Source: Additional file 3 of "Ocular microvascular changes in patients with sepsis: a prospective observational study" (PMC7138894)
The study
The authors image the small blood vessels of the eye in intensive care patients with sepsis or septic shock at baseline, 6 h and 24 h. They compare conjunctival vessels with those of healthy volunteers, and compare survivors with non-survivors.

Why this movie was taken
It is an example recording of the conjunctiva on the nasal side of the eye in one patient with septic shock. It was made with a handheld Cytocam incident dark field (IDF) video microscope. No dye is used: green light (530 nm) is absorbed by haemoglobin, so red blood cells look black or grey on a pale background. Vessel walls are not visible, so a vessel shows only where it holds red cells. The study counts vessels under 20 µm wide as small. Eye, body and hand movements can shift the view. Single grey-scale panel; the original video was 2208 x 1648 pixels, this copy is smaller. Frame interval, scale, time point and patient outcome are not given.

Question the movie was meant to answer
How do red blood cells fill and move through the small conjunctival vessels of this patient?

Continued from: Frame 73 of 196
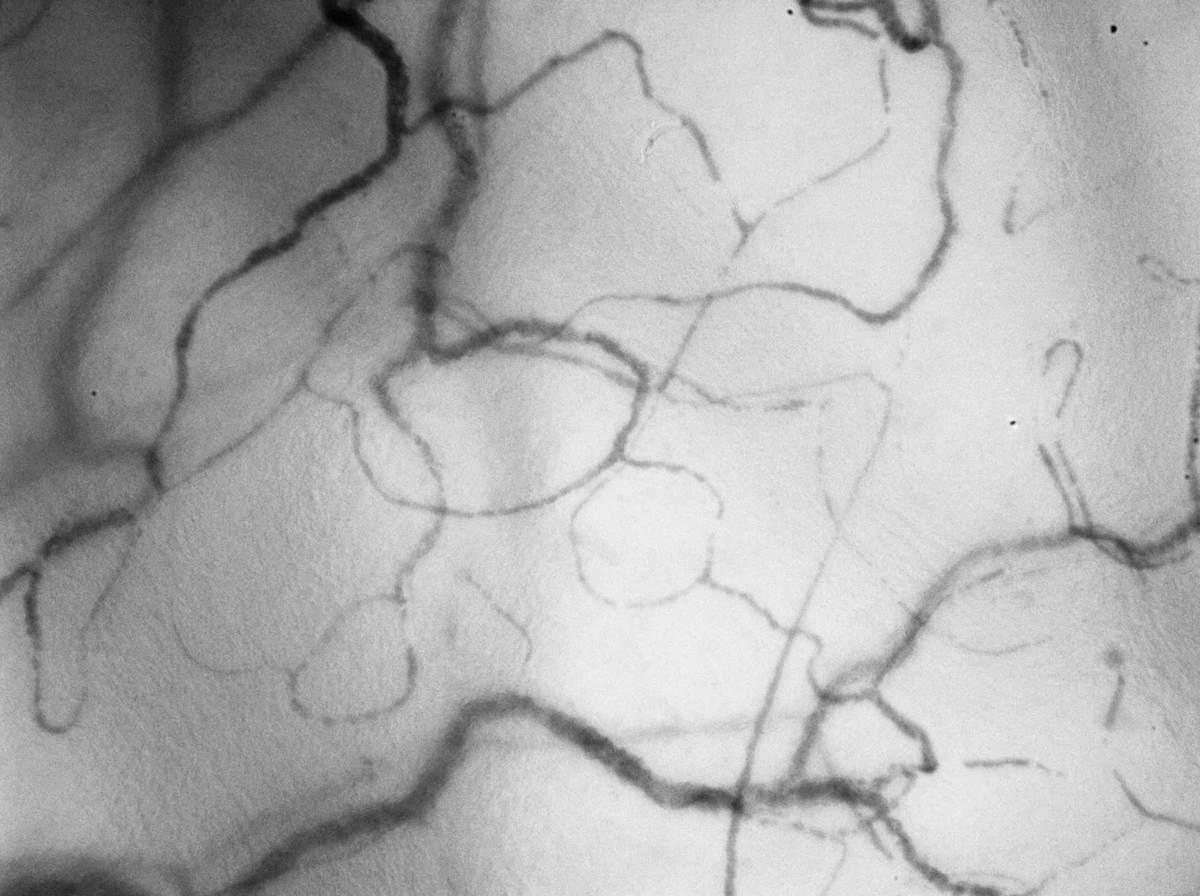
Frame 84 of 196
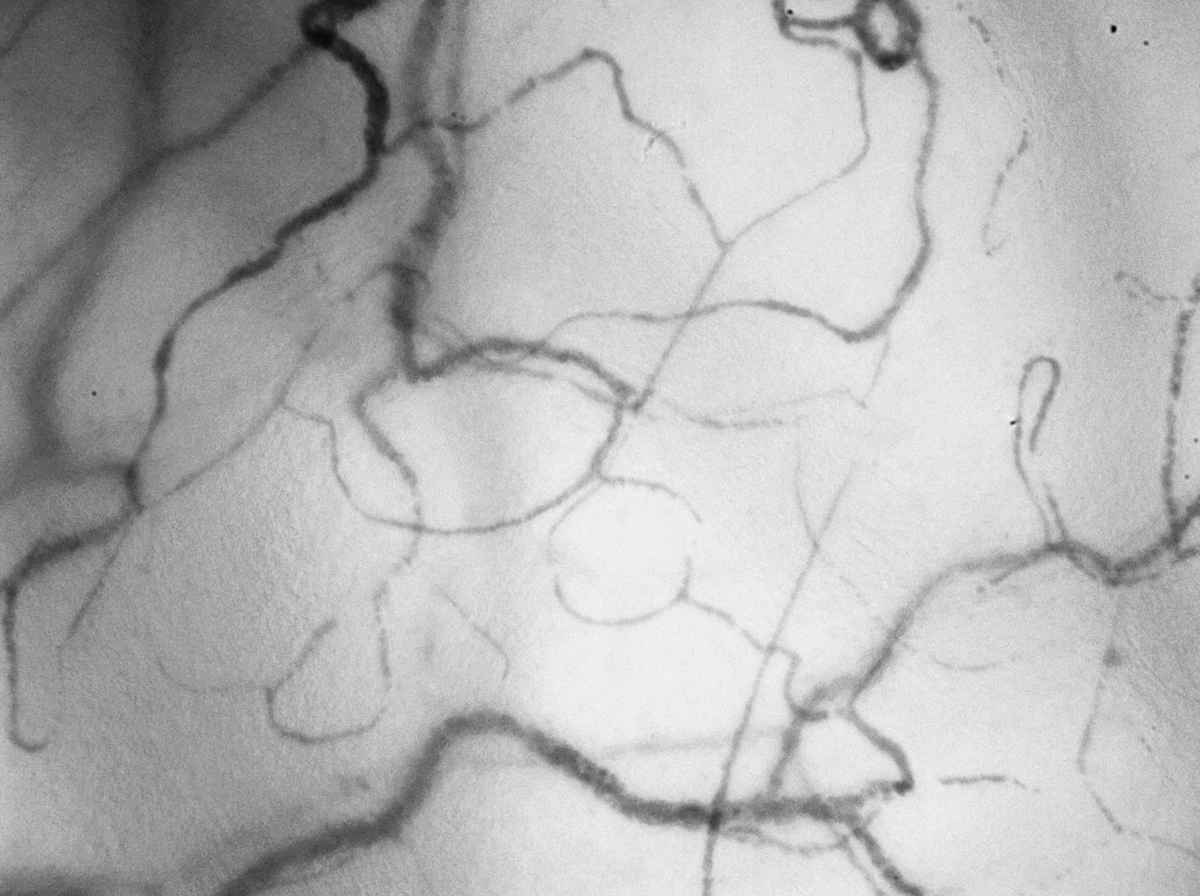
The lower loop now divides an incoming red-cell train between two open limbs. A short run crosses the capillary arc and reaches the loop's entrance, where it thickens into a dense column. It then extends both up the near limb and around the bottom, while the vessel above carries only broken files. The limbs are therefore parallel routes, probably sharing red cells unequally. Before this, a dense run climbed out toward the central arcade, again supporting upward drainage.

The long straight vessel that passes the ring's outlet hesitates. From about frame 79 the tail of its column barely moves, while cells arriving through a fine feeding vessel turn into a short connector up to the upper branch. The supply reaches the fork but doesn't enter the straight vessel, so this brief stop is local.

In the hairpin, a column lengthens up one limb, rounds the crest and starts down the other, suggesting a flow direction there. The branches leaving the upper junction refill from the oblique vessel. The ring stays perfused, but thins on its left shoulder and breaks on its right. Supply remains heterogeneous, with a short stop beside flowing neighbours.

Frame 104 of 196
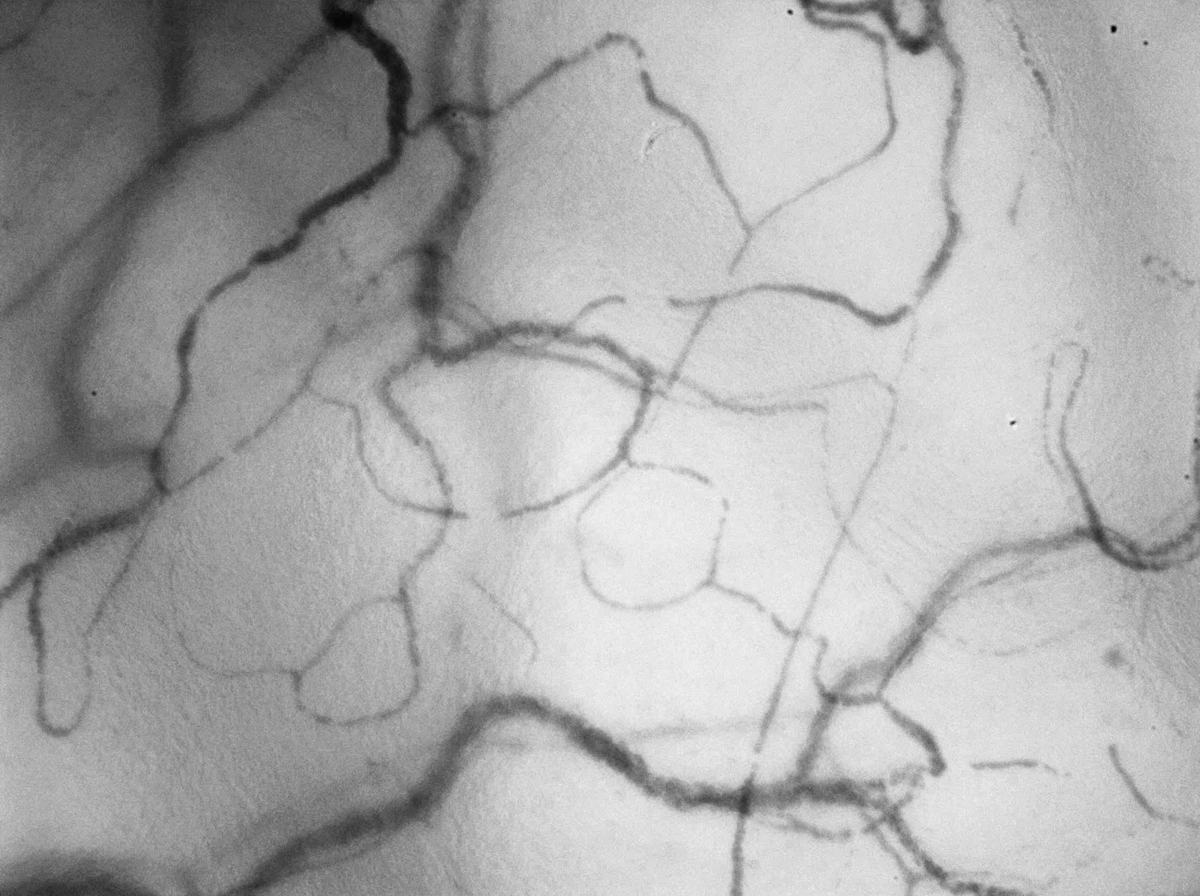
Red cells complete several routes. The long straight vessel has restarted: a plasma gap moves stepwise downward, past the ring's outgoing branch and almost to its crossing with the large trunk, with a column close behind. In the hairpin, the dense column rounds the crest, descends the second limb and reaches the collecting vessel, leaving sparse files upstream, so this loop is diluted but still flowing.

The upper branch repeats its earlier pattern: one gap travels right into the bend while another opens behind it. A new gap also crosses the bottom of the central arcade toward the central junction. The lower loop goes from uneven trains to thin files in both limbs, joined to a denser column above.

The ring loses pace at the end. Its right-side beads, which had been climbing steadily, slow and then stand still over the last few frames, and the left side and outgoing branch slow too. The break on the right shoulder now keeps its place because the cells around it have stopped.

Recurring gaps at separate sites favour fluctuating upstream partition; the ring's pause needs a change in driving pressure or resistance as well.

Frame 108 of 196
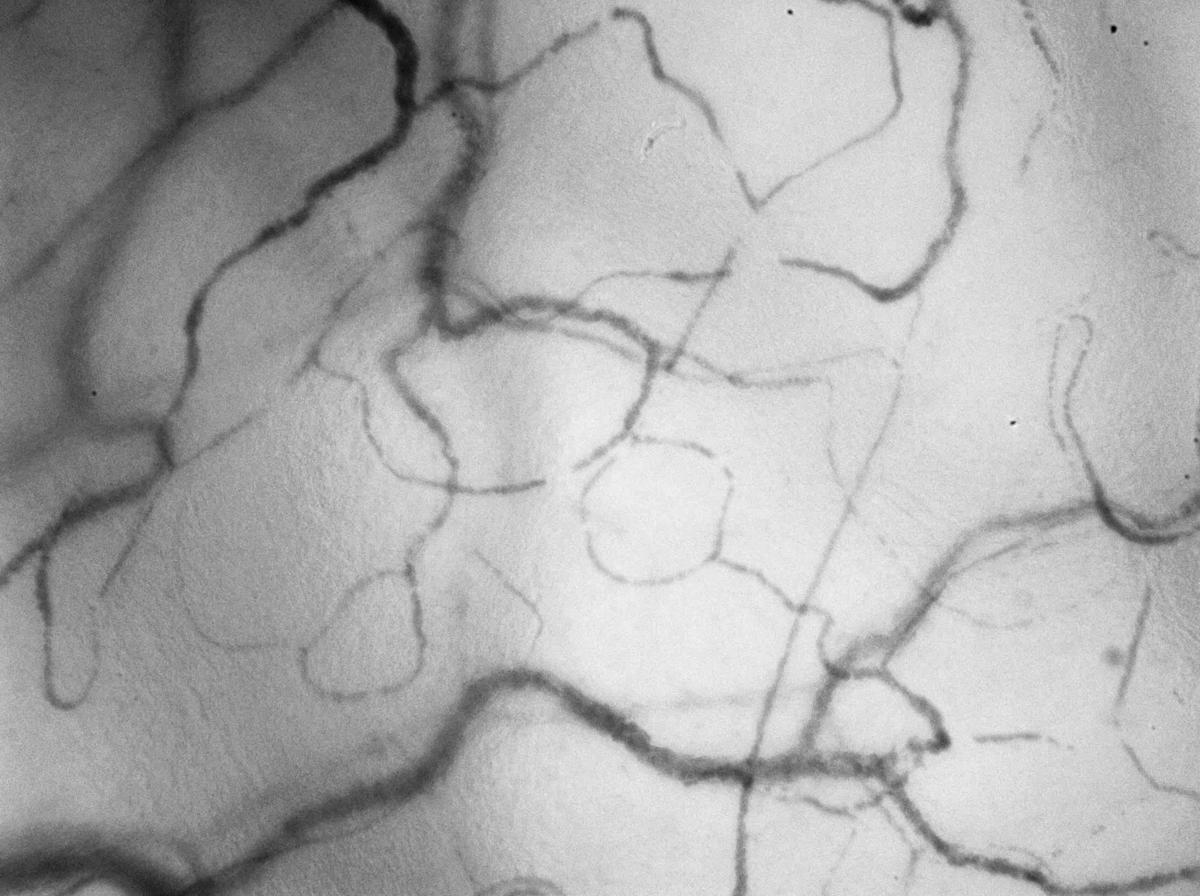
The ring's right side is almost at a standstill, then begins to creep again. The break on its right shoulder holds its place because the neighbouring beads have stopped too, which separates this from a single vessel segment leaving focus. The left side and outgoing branch still move, but slowly, and a new plasma gap enters the left shoulder. A small change in the pressure between the central junction and the exit could stop this bypass while the rest keeps flowing; that is a guess.

Elsewhere, trains keep travelling. In the upper branch, the next column follows its gap rightward past the oblique vessel, and in the central arcade a gap of nearly constant length moves most of the way to the central junction. The straight vessel's gap reaches the large trunk and disappears; the vessel may join the trunk or only cross it. In the oblique vessel, a separate gap reaches the upper junction from below.

On the far side, a run lengthens toward the collecting vessel through a stretch that held no visible red cells, so that branch was open and probably drains there. The lower loop's entrance breaks as its feeding arc thins.

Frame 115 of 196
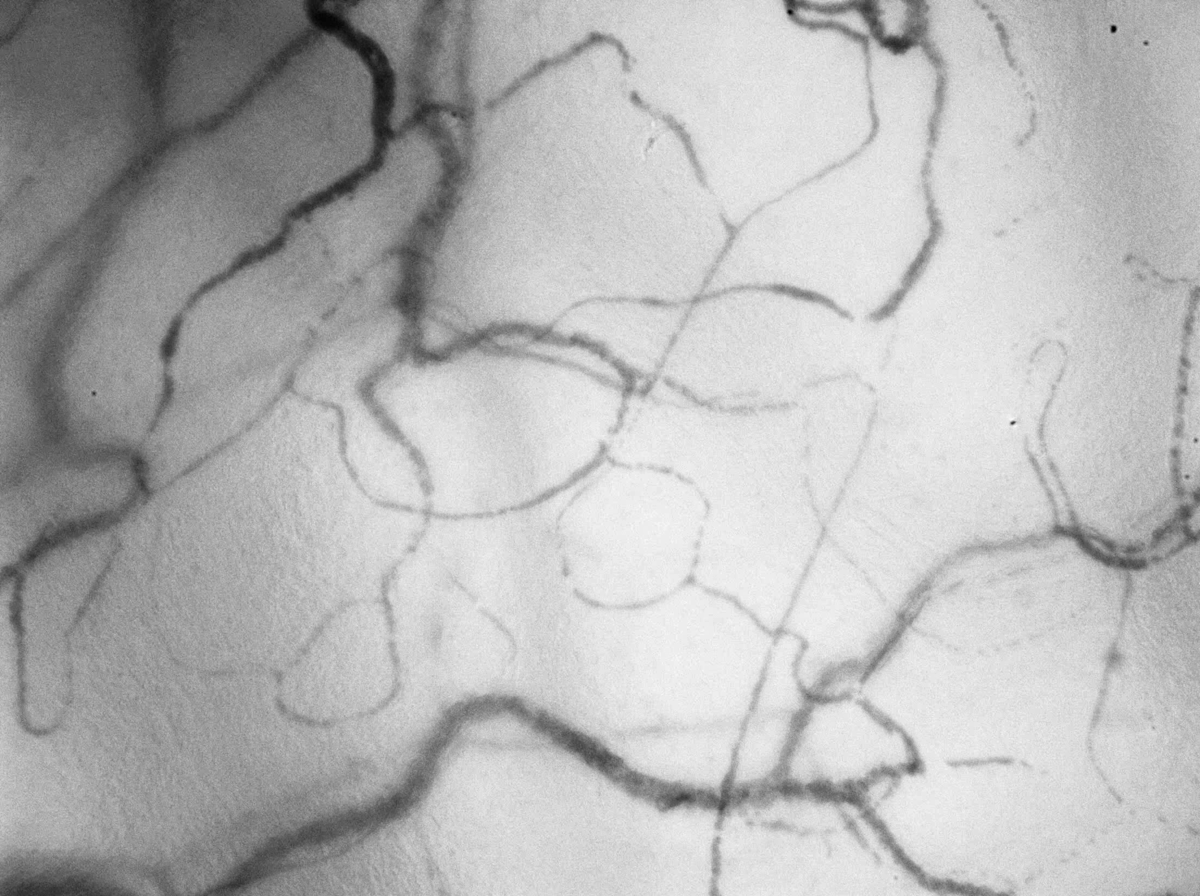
The ring recovers from its brief stop. Beads climb the right side again, so the fixed break was a short standstill of moving blood rather than lost focus. A plasma gap meanwhile passes down the left side from the shoulder, while shorter breaks appear lower on the right, so the bypass is open again.

In the central arcade, the gap reaches the central junction and the column behind it closes up to that point. Plasma then climbs the arcade's right limb, which also receives the ring's returning cells, and the limb thins. The ring's left side has its own supply beside this limb, so the two gaps are separate.

The long straight vessel loses speed, its column below the ring's outlet advancing by much smaller steps than before although it stays full. In the upper branch, the next gap travels to the bend and shortens, with a dense train behind it. The slender side vessel thins and breaks just before the left-hand trunk, so gaps also reach wider vessels.

Red-cell content and speed thus change independently: a well-filled vessel can be slowing, and a diluted one can be moving.

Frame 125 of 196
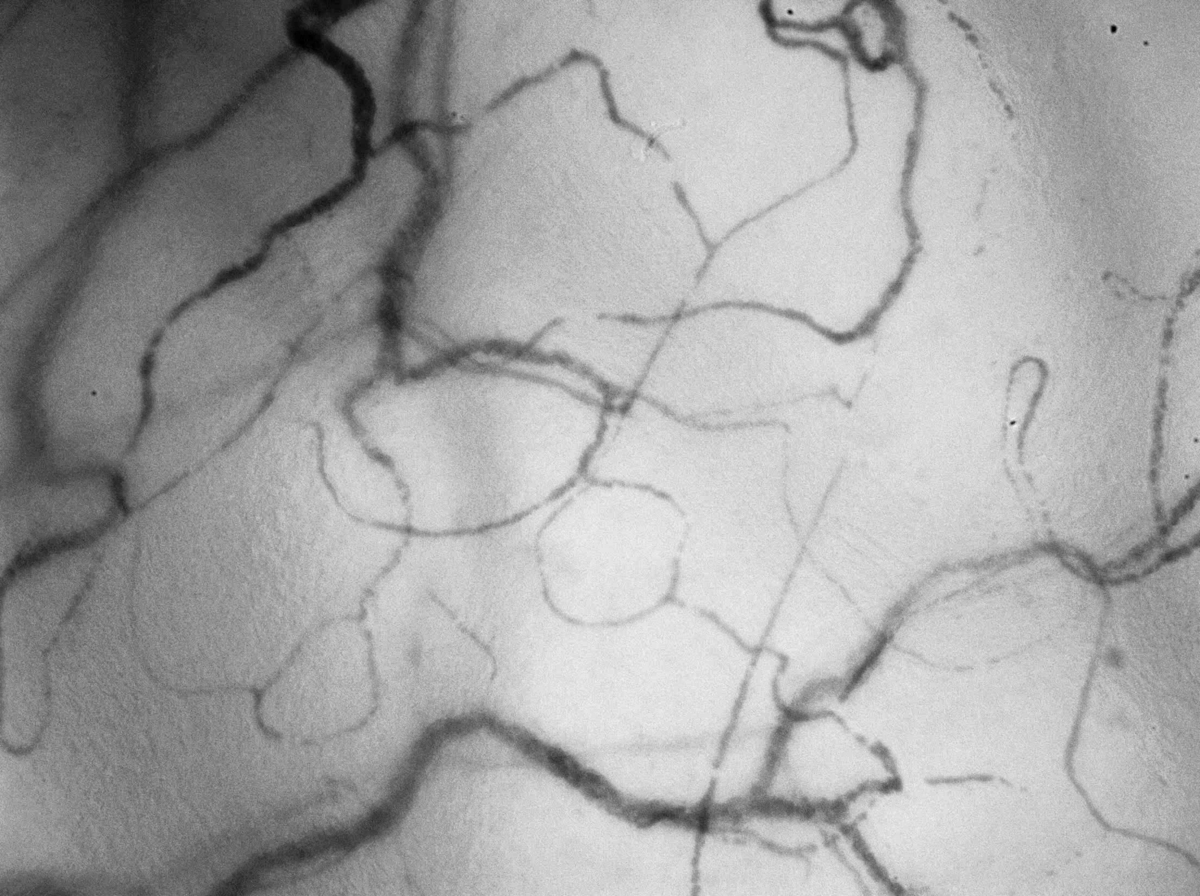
The long straight vessel comes to a halt. The column around the clear spot just above its crossing with the large trunk stops moving, and a clear stretch at its upper end stays fixed. Red cells still arriving at the fork above pass into the connector toward the upper branch. Its supply is therefore present, and a local obstruction or loss of pressure difference is more likely than upstream emptying.

The ring keeps flowing. Its left-side gap rounds the bottom and closes at the exit as the following file arrives, while beads on the right side climb toward the central junction.

Upstream, another gap crosses the arcade to the junction. The arcade's column then stops advancing in the last frames and the mouth of its side branch clears, though this is too short to call arrest. In the upper branch, the previous gap clears through the bend, and a new gap opens on the left. Gaps leave the upper junction.

The far branch shows red cells entering its distal end, rounding the bend and joining the thin file above, strengthening drainage toward the collecting vessel. A train rounds the hairpin's crest, while the capillary arc supplies both limbs of the lower loop.

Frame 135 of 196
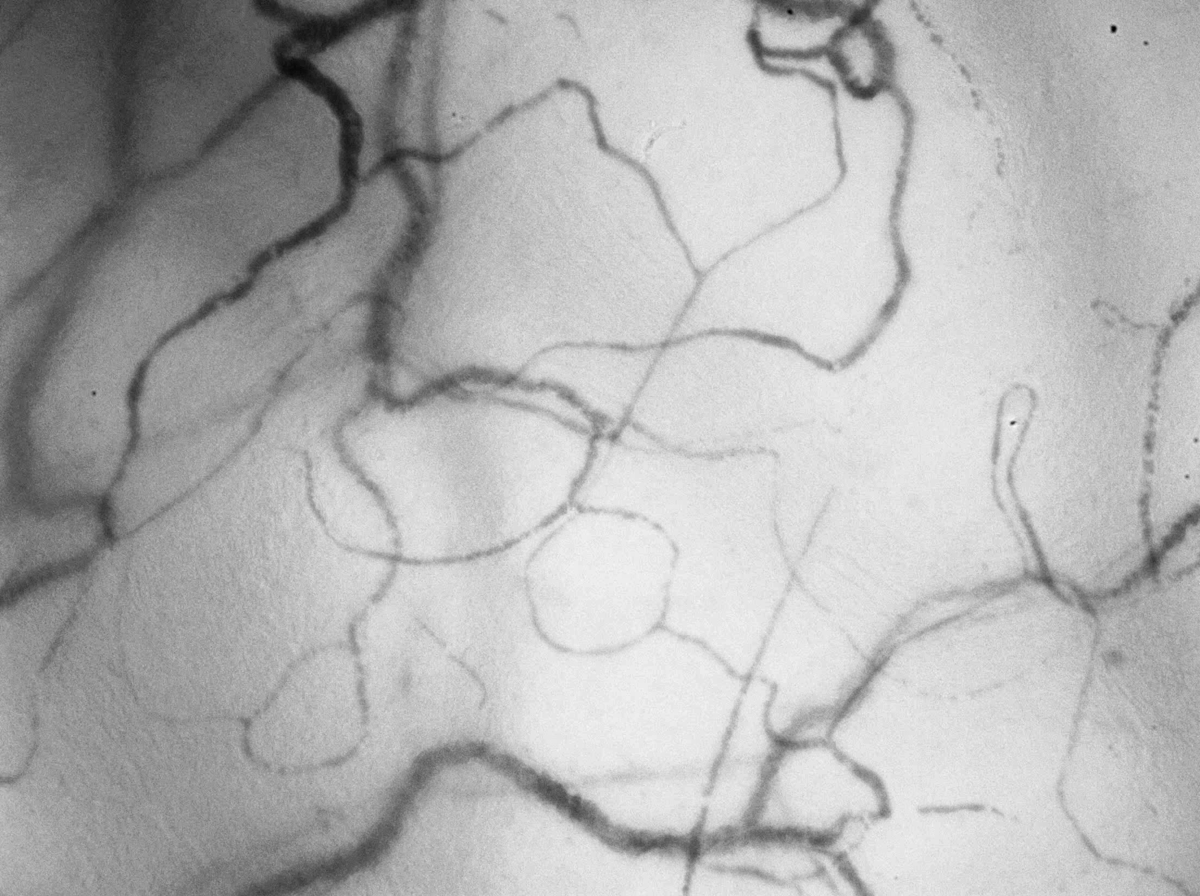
Two filled vessels now stand still beside flowing ones. The long straight vessel keeps the same pattern of red cells and clear spots throughout, including the spot just above its trunk crossing, so that spot is plasma held in a stopped column. The bottom of the central arcade also stops: its cells keep the same arrangement from the side branch to the central junction, and the mouth of the side branch stays clear although its parent vessel keeps moving. Both could be mistaken for well-perfused vessels because they remain dark.

The arcade's right limb moves at about half its earlier pace. This fits losing the arcade supply while still receiving the ring's return, which climbs to the central junction as before.

Elsewhere red cells flow on. In the upper branch, the last gap crosses past the oblique vessel and clears. The branches leaving the upper junction carry their breaks away. In the hairpin, a dense column descends the second limb toward the collecting vessel. The lower capillary arc and far branch thin.

A leukocyte or red-cell plug, closure at a branch mouth, or balanced pressures could stop these segments; none is visible.

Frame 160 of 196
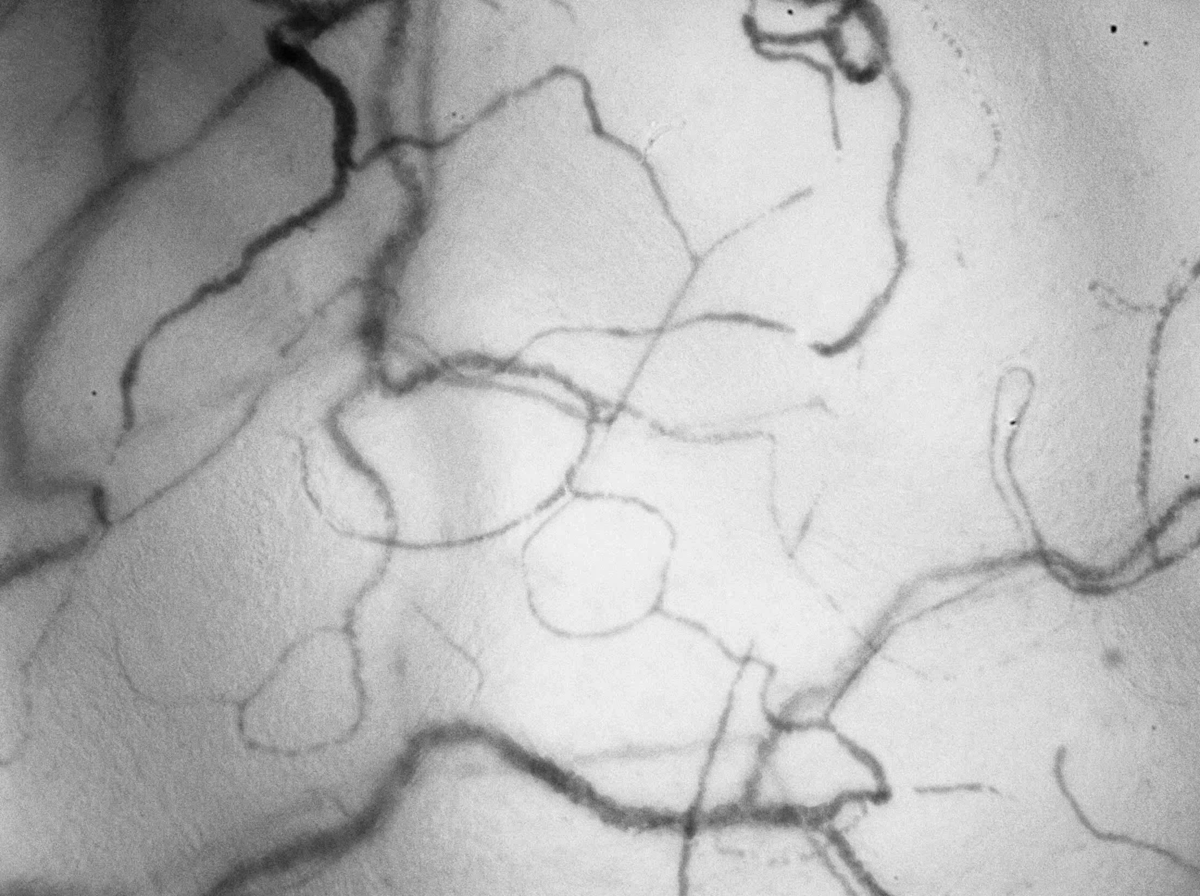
The long straight vessel restarts after standing still since about frame 120. Around frame 147 its cells move down again, the persistent clear spot passes, and the vessel fills through the spot and beyond the trunk, making crossing likelier than ending there. Higher up, a long plasma gap opens as the column's tail recedes downward; the next cells then enter slowly, so the restart is uneven. A reversible obstruction is possible, but its cause isn't visible.

The bottom of the central arcade stays arrested. Its red-cell pattern hardly shifts, the side-branch mouth stays clear, and trains keep passing down the parent vessel to the left-hand trunk. The stop is local, and the arcade's right limb still runs slowly on the ring's return.

The left-hand trunk's column breaks just above its lower junction, as a plasma gap enters it from below.

Elsewhere, known routes repeat. Two successive gaps travel to the upper branch's bend. A dense train crosses the capillary arc, enters both limbs of the lower loop, then gives way to thin files. In the far branch, a new train rounds the distal bend with plasma ahead. The hairpin thins; the ring's right shoulder breaks and refills.

